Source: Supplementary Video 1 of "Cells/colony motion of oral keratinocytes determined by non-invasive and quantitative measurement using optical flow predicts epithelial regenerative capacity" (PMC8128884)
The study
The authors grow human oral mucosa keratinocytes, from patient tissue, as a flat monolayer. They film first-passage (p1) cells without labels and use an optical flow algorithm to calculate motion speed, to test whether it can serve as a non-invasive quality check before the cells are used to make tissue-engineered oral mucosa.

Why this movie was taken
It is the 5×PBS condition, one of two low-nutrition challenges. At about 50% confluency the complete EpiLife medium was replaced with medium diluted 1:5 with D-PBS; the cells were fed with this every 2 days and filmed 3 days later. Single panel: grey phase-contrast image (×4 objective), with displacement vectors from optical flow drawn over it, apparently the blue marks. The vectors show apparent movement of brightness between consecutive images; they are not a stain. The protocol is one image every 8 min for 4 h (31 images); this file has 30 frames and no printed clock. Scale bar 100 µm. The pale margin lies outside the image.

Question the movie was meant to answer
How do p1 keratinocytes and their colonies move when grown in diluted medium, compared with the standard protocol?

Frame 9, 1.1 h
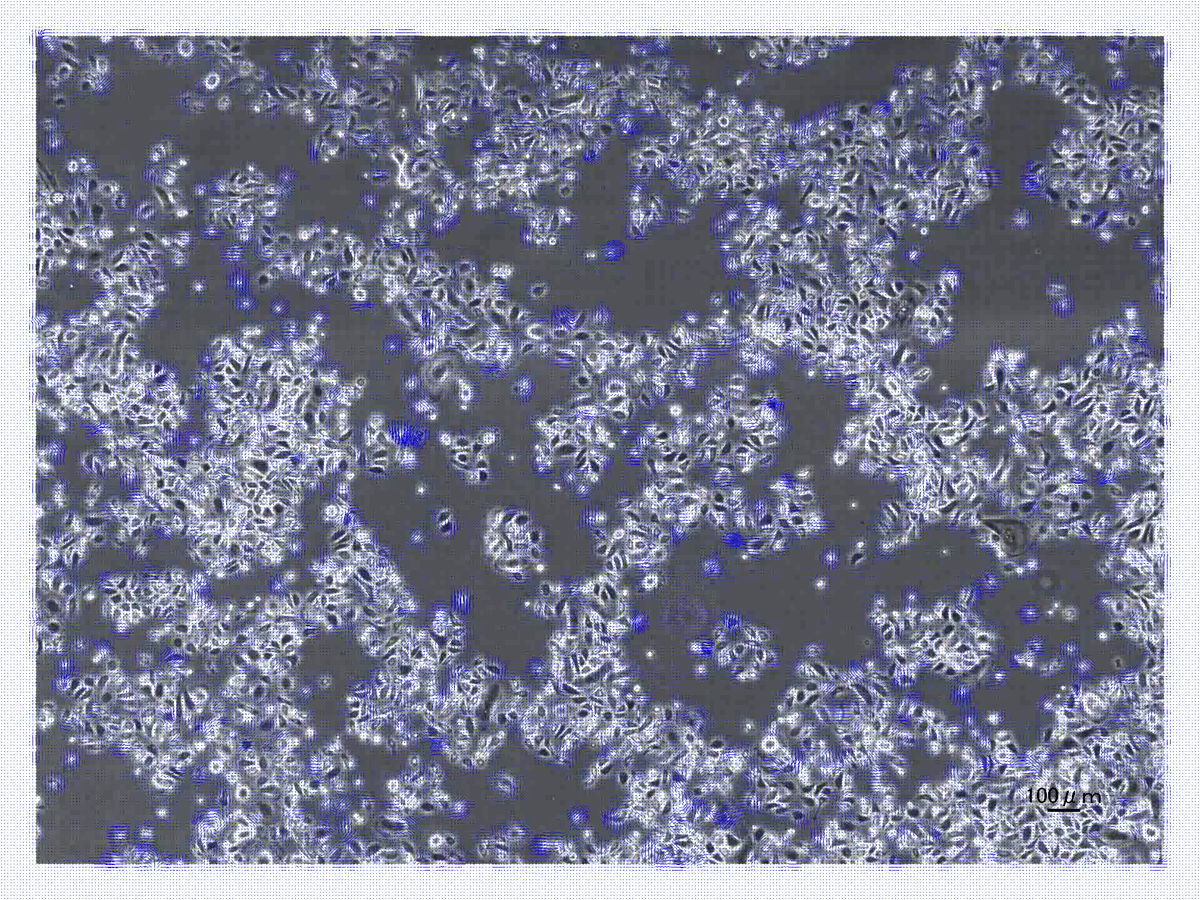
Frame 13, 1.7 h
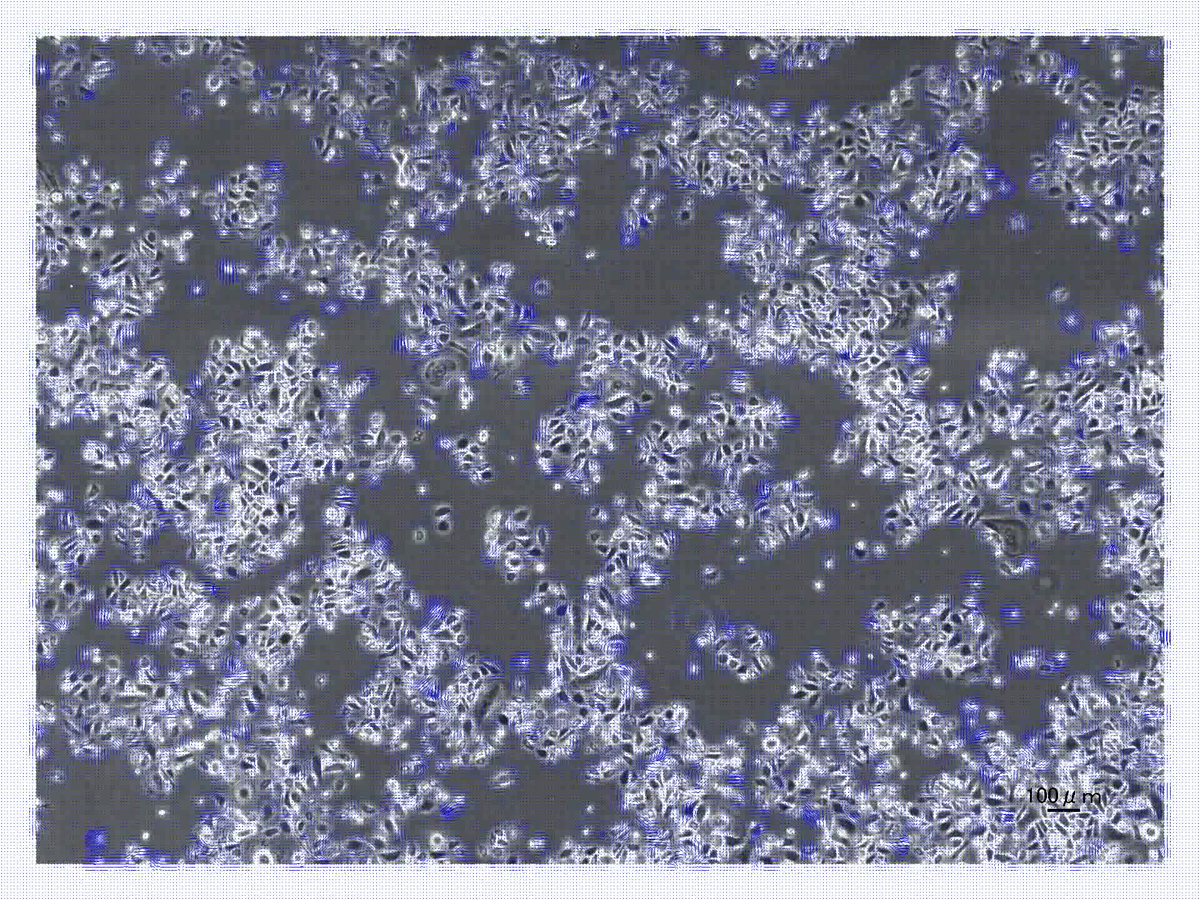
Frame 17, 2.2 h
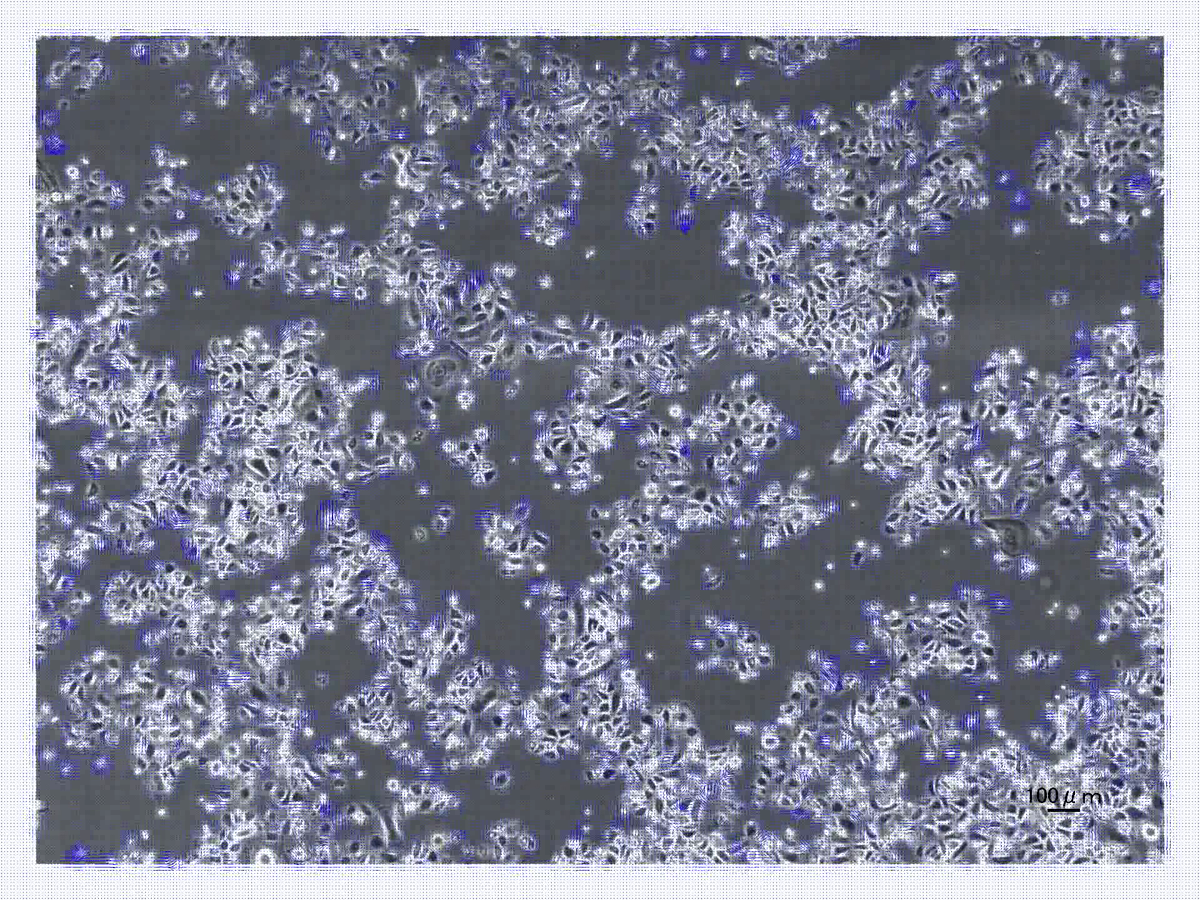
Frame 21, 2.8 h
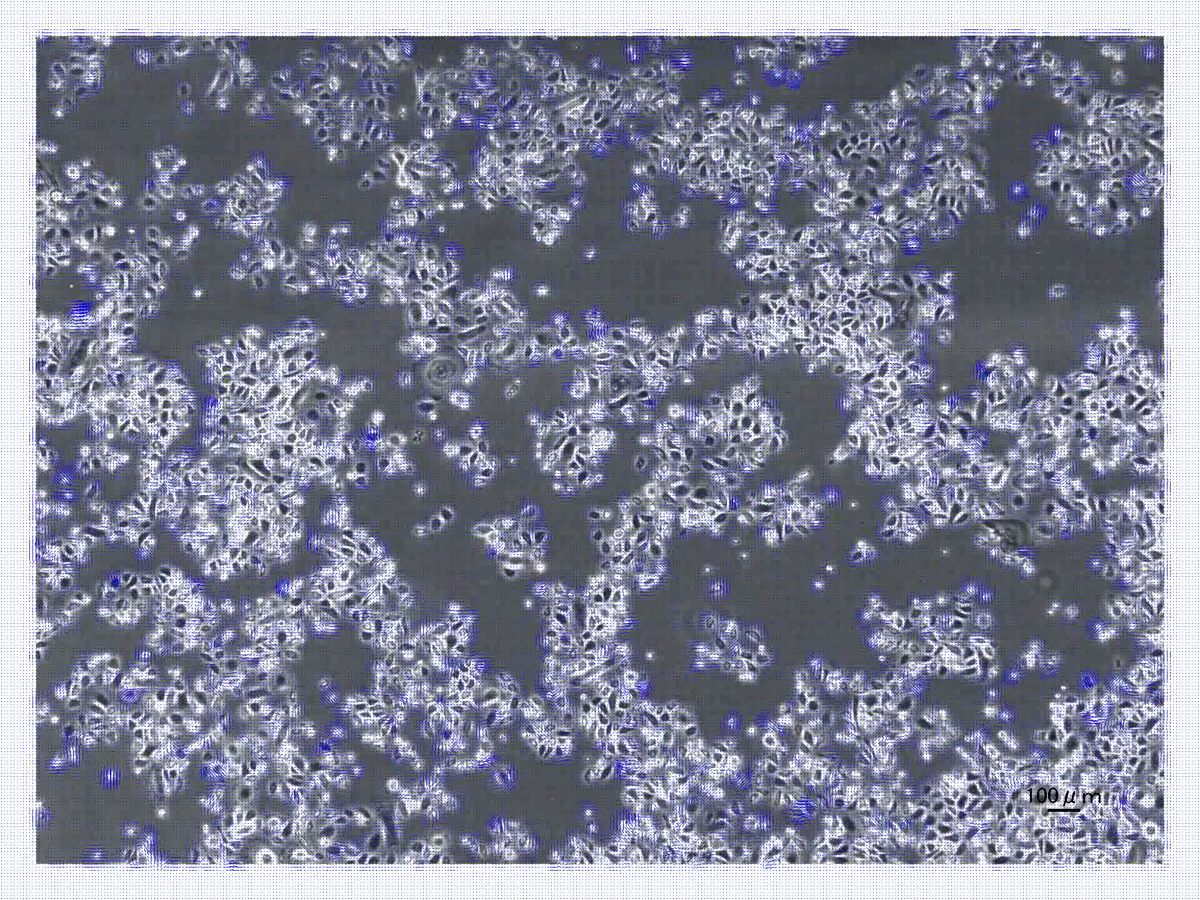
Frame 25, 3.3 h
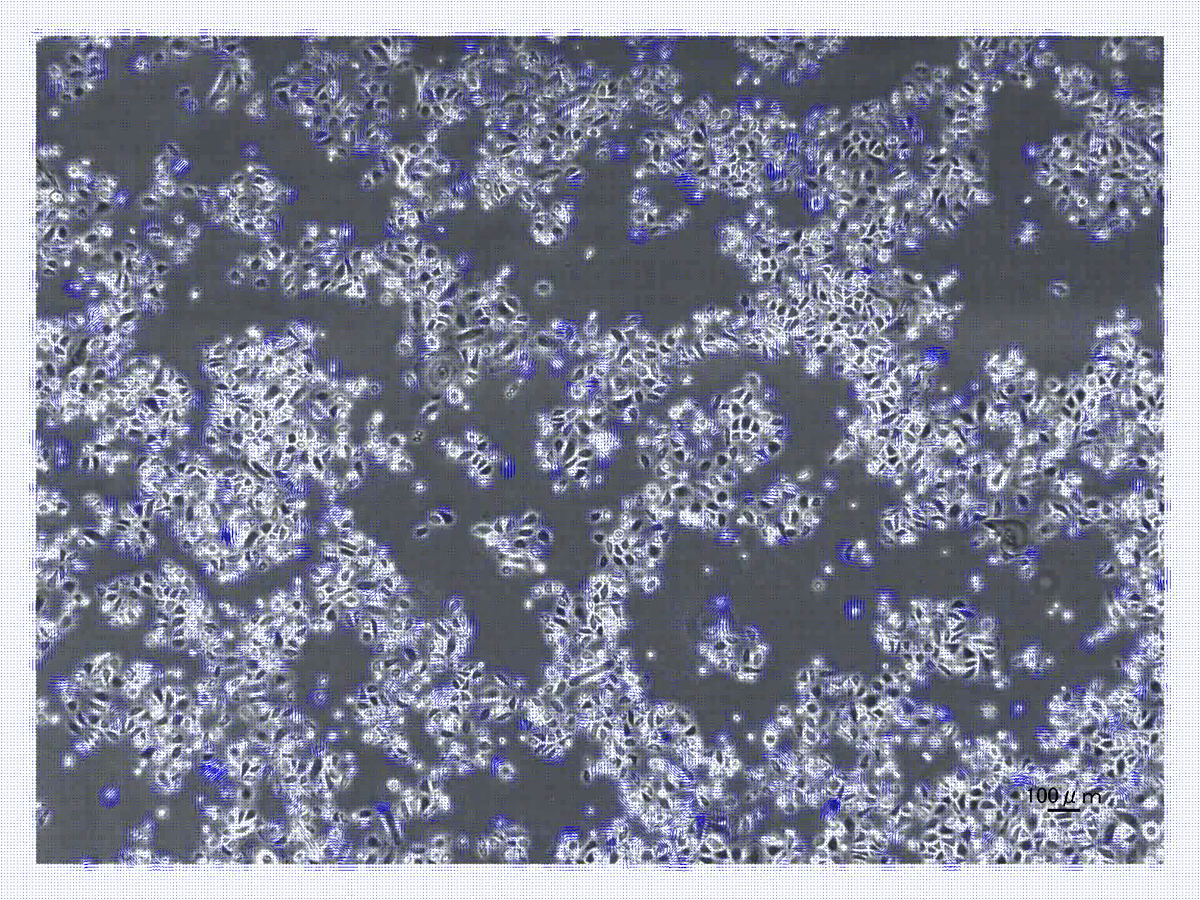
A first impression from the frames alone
Motility persists without colony expansion: joining and leaving appear to balance. After the first hour the main gaps stay open although cells keep shuffling, leaving and joining colonies. This looks like a steady state between shedding and capture rather than arrested migration. For the study it means that mean optical-flow speed and sheet-closing ability can separate, so a culture could score as motile yet not spread. The cause (weak outward bias, retained cohesion, lost growth factors) is inference.

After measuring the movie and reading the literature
Colonies churn but hardly spread in four hours
In diluted medium, cells keep moving and swapping in and out of colonies while the gaps barely close over four hours, but a film of well-fed cells also shows far more churn than spread, so the pattern is not evidence of an effect of poor nutrition.

What could not be tested comes first. The paper offers no unlabelled control matched for density, donor and time, divisions were not counted, and growth factors and cohesion cannot be read from these films. Any statement about why colonies fail to spread is untested.

What is seen, in one 5xPBS field: the stage is steady to 0.2 px. From frame 9 to 30 covered area goes only from 59.5 to 60.1 %, and large gaps keep about 35 % of the field. Cells still move about two pixels per frame, and the area crossed by edges grows with the time between frames, which flicker would not do. Closure is slow, not absent: +0.56 +/- 0.14 points per hour, positive in 15 of 20 tiles.

I counted 39 joins and 28 leaves (p=0.22). The counts fit a balance but do not prove it, and some joins were static bright dots touched by an edge. Across the five distinct fields joins equal or exceed leaves every time, 286 to 250 (p=0.13), so a small excess of joining is possible.

I then tested outward bias at the edges. The raw measure suggested expansion in all five fields, but playing frames backward gave much the same sign, so most was bias of the method. Corrected outward motion is +0.067 +/- 0.016 px per frame in 5xPBS and +0.022 +/- 0.016 in full medium. The test recovers 1 px shifts well but half-pixel shifts poorly. It gives no support for a weaker outward drive in diluted medium.

Full medium also shows edge gain close to loss (4.62 and 4.43 % per frame), with about three times the exchange rate. It does gain area faster, +1.07 points per hour. A division account fits the late slopes of 5xPBS and full medium but not the other three fields; 20xPBS even loses 4.5 points over the film. The vectors alone change the standard slope twofold (2.26 against 4.57 %/h).

The source paper already plots covered area as almost unchanged over four hours beside sustained motion in ordinary cultures (Fig 1). Later work from the group shows that removing EGF from complete medium lowers motion without a significant change in doubling time. Left as new are the 5xPBS area curve and the exchange counts, from one field.

Verdict: real, but expected from a short film and not shown to be specific to dilution. Matched, unlabelled 24 h films with division counts would decide whether nutrition changes the balance or only the turnover.

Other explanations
1. Dilution-specific shedding-capture steady state (about 7 %). For: 39 joins, 28 leaves, stable singles. Against: similar near-balance in full medium; exchange is rarer in 5xPBS; slope and edge motion are positive.
2. Dilution weakens outward bias (about 10 %). For: slower net gain than full medium. Against: the direct test shows no weaker outward edge motion in 5xPBS, though it is poorly calibrated below 1 px. Retained cohesion and lost growth factors are untested; EGF withdrawal lowers motion in later work.
3. Overlay or segmentation artefact producing the flatness (about 10 %). For: overlay density changes and alters slopes. Against: three thresholds and the red and green channels all give slow closure; raw Video 5 shows churn; gaps are visibly open.
4. Contact inhibition in a denser field (contributor, about 15 %, not exclusive). For: 57-60 % covered here, 46-49 % in standard; motion falls from 70 % starting confluency in Fig 1B. Against: large gaps remain. Not separable without matched density.

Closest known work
Nearest: PMC8128884 (source, opened). Same cells; covered area almost flat with sustained motion in ordinary cultures. What is left as new is only the 5xPBS area curve and the exchange and edge counts, from one field.
PMC10392064 (opened, passages): same group; removing EGF from complete medium lowers motion while no significant change in doubling time was seen, so motion and proliferation can separate; E-cadherin rises under EGFR/Src inhibition. No area or exchange measurement in the passages read.
PMC6904747 (not opened, abstract): epidermal stem-cell colony motion and proliferation, different culture.
PMC6131553 (not opened, abstract): confluent keratinocyte sheets migrating after serum deprivation and re-stimulation.
PMC13571252 (not opened, abstract): optical flow loses sensitivity in confluent oral sheets.
Three searches on attachment-detachment balance found no direct match; ten-hit lists are not proof of absence.

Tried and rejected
Uncorrected outward edge motion (+0.06 to +0.26 px/frame in 5 of 5 fields) looked like expansion everywhere, but time reversal shows most of it is estimator bias. My earlier description of the shuffling as mostly back-and-forth is withdrawn: moving singles are fairly straight over five steps (net/path 0.77, n=30; selected for fast movers). The first-hour rise was rejected because the overlay changes. Blue-channel segmentation was rejected because vectors inflate coverage. A first flow script gave no output; another had a syntax error. A dilution-specific plateau was sought and not found.

